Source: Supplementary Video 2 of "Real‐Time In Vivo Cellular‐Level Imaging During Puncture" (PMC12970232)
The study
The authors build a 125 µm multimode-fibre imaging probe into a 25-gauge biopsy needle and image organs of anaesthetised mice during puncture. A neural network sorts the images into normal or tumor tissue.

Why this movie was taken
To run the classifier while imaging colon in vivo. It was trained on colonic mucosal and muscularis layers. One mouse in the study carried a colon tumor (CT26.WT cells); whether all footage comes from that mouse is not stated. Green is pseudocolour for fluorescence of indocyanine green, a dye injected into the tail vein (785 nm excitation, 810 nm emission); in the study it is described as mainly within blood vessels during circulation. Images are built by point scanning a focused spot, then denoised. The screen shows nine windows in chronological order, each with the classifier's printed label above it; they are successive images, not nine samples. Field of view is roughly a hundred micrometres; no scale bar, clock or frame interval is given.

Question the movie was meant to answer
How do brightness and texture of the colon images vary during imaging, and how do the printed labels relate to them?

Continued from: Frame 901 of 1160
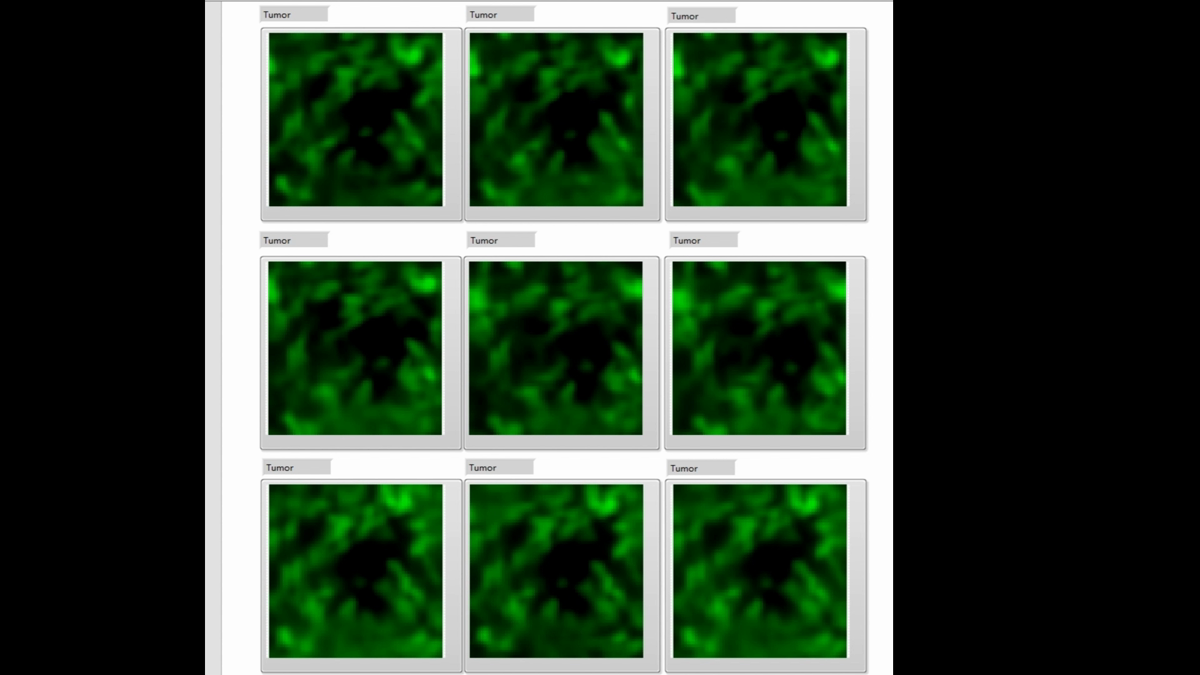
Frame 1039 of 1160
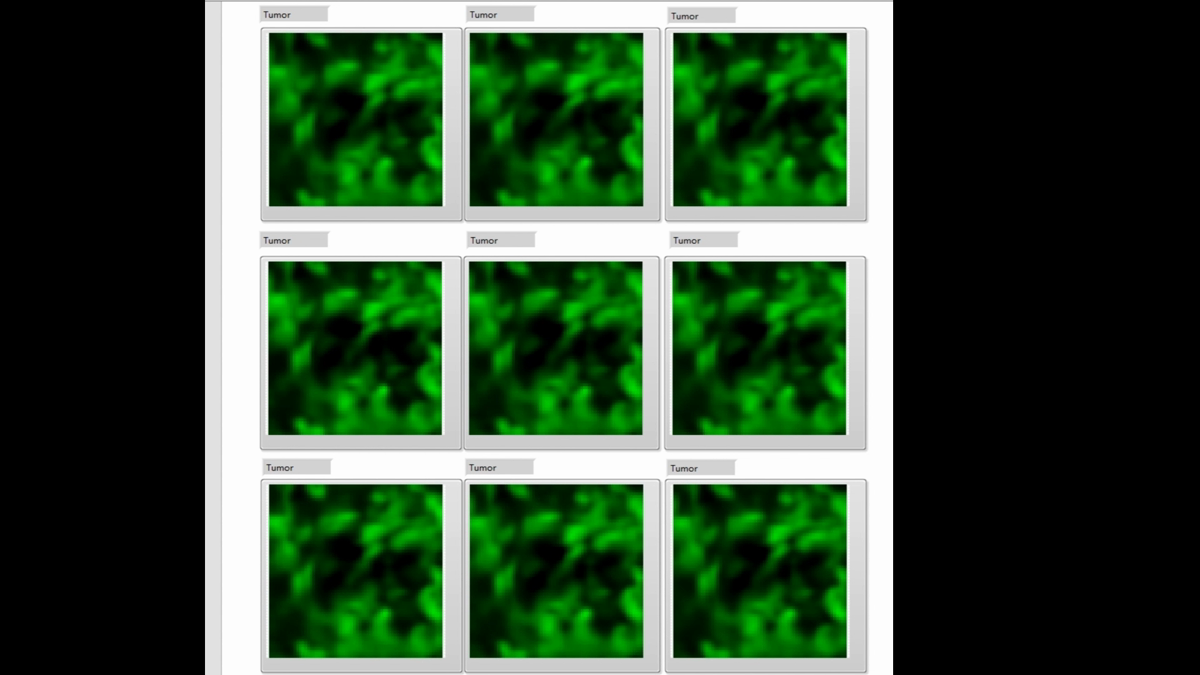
The tumor tissue stops sliding, and its main dye-poor area then gains signal while the field holds still. By now only about a quarter of that area is still as dark as when the slide ended. The small dye spot it carried has flattened and faded into the surrounding signal, while the smaller dark area beside it keeps most of its darkness. A thin oblique strand has sharpened along the dim band between the two and holds its place.

Dye-rich tissue around the dark areas has also brightened, raising the mean signal by roughly a third and forming rounded patches very roughly 10 µm wide. A slow shift in depth or closer contact probably explains this, because structures appear and vanish rather than simply brighten; leakage could add to it but should not remove a spot. The strand could be a capillary segment or dye between packed carcinoma cells. The weak signal in the main dark area shows that it was not uniformly free of dye through its depth, or that some dye has now entered, which weakens a solid necrotic zone.

All nine labels stay Tumor through this brighter texture of coarser, higher-contrast patches, so a large rise in signal does not change the call.

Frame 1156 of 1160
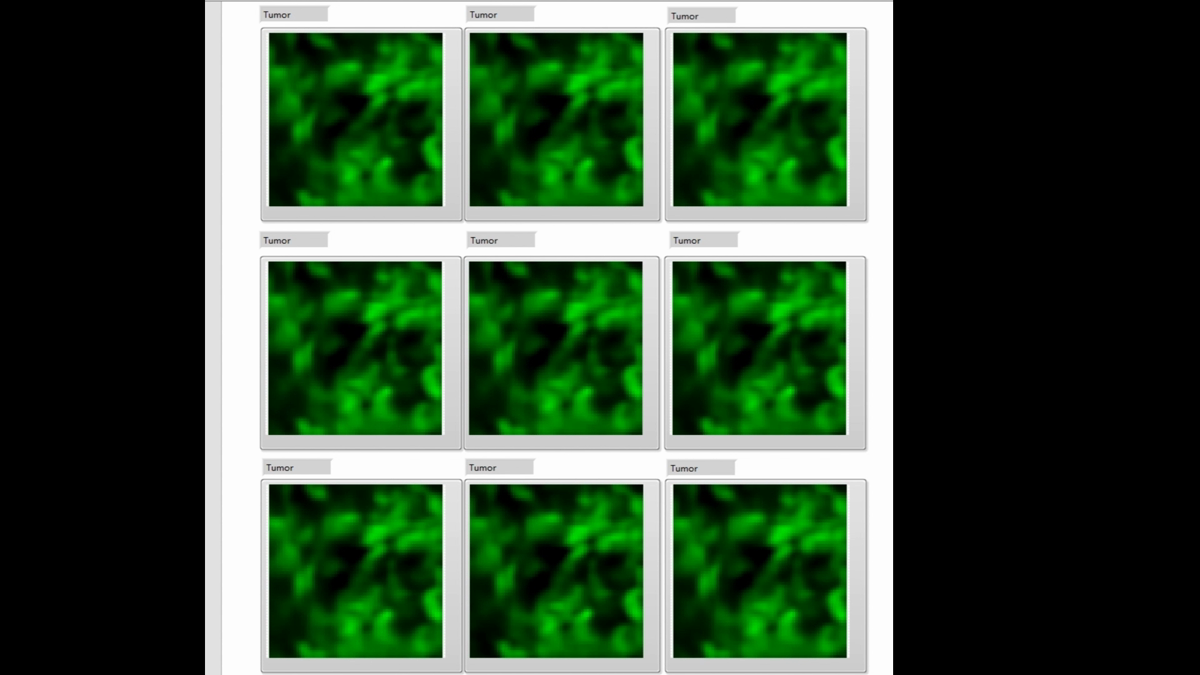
The tumor tissue still holds its place under the fibre while the once-larger dye-poor area, the one that carried the small dye spot, loses almost all of its darkness. Faint signal now covers it, crossed by a short branch, and only a few percent of it is as dark as when the slide ended. The oblique strand beside it broadens and joins more continuously with the dye-rich tissue above. The neighbouring dark area on the strand's other side, originally the smaller one, has shrunk less and keeps a nearly black core with a sharp, wedge-like edge.

Because neighbouring patches have not moved sideways, sliding cannot explain this. A slow change in depth or tilt probably brings a capillary segment, or dye between carcinoma cells, into focus. Slow leakage from a nearby vessel is also plausible, since the signal has built up gradually over many images, but part of it has a branched form and a general dye rise should not spare the core next to it. Without a depth series, the two cannot be separated.

All nine labels stay Tumor, now at a mean signal well above that of the earlier tumor images yet still below that of the normal clips. These near-repeats of one site are weak evidence of general accuracy.

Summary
Normal colon mucosa houses epithelial crypts within vascularised connective tissue, whereas carcinoma can disrupt that order. Indocyanine green, largely bound to plasma protein, should report blood plus any leaked dye.

The opening title identifies the first two clips as normal colon. Through frame 196, diffuse dye surrounded one persistent dye-poor area that drifted by about a tenth of the field. At frame 199 a cut, replacing all nine windows at once, brought broad dye-rich bands around three dye-poor areas, probably crypts. These bands crept, shifted briefly back and forth three times, and became finely beaded by frame 421, while the gaps stayed largely dark.

After the title at frame 424, the tissue identified as tumor showed a disordered mosaic without recognisable crypts (frame 496). Brief jolts distorted it before 631. It crept by 766, slid by about a quarter of the field by 901, and then stopped. From there to 1156, without sideways motion, the larger dark area gradually lost nearly all its darkness while its smaller neighbour stayed mostly dark, through a depth shift, leakage or both. Neither blood flow nor vessel growth was resolved. Frame numbers are not tissue time, because the movie is edited and has no clock.

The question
The movie answers this partly. Brightness and texture both differ between the clips. The mean displayed signal of every normal image exceeded that of every tumor image, and fine texture relative to brightness was stronger in every tumor image, so the movie alone cannot say which cue the network uses. Within each tissue, the labels tolerated wide variation: diffuse (85) and strongly banded (421) normal tissue both read Normal, and tumor images read Tumor through a nearly two-fold range of brightness. Two isolated tumor images were called Normal, shown from frames 589 and 691. Both were far dimmer than the normal clips, so brightness alone does not explain them. The first was among the smoothest tumor images; the second was ordinary in sharpness. Both came as the tissue stepped briefly back, but other such images stayed Tumor. The few sites, many near-repeats, unknown display scaling and timing, and absence of matched histology prevent any estimate of accuracy.

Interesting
1. The presumed crypts stayed dark from frames 199 to 421, apart from a faint haze in one. Epithelium may have limited dye entry, or these may simply be avascular gaps. I am moderately confident that they are crypts, because capillaries form honeycomb-like rings around crypts in the mouse colon (PMC10272736). A nuclear or epithelial counterstain with matched histology would identify them, and a longer timed recording would test dye entry.

2. The band between two crypt-like areas showed beads about 15 µm apart that kept their places and sharpened in a step as the tissue shifted. Capillary segments crossing focus or dye-excluding stromal cells could explain them; confidence is low, because denoising may exaggerate spots. Raw images, a depth series and endothelial labelling would separate these causes.

3. The tumor's larger dark area was not uniformly empty: a small dye spot travelled with it (frame 901), and the area then filled with faint, partly branched signal (1039–1156). It may be packed carcinoma cells with sparse capillaries or slow leakage, rather than solid necrosis. I am fairly confident that the spot is real tissue, but not of its identity. A large, non-leaking vascular tracer, a depth series, and viability and endothelial staining could test this.

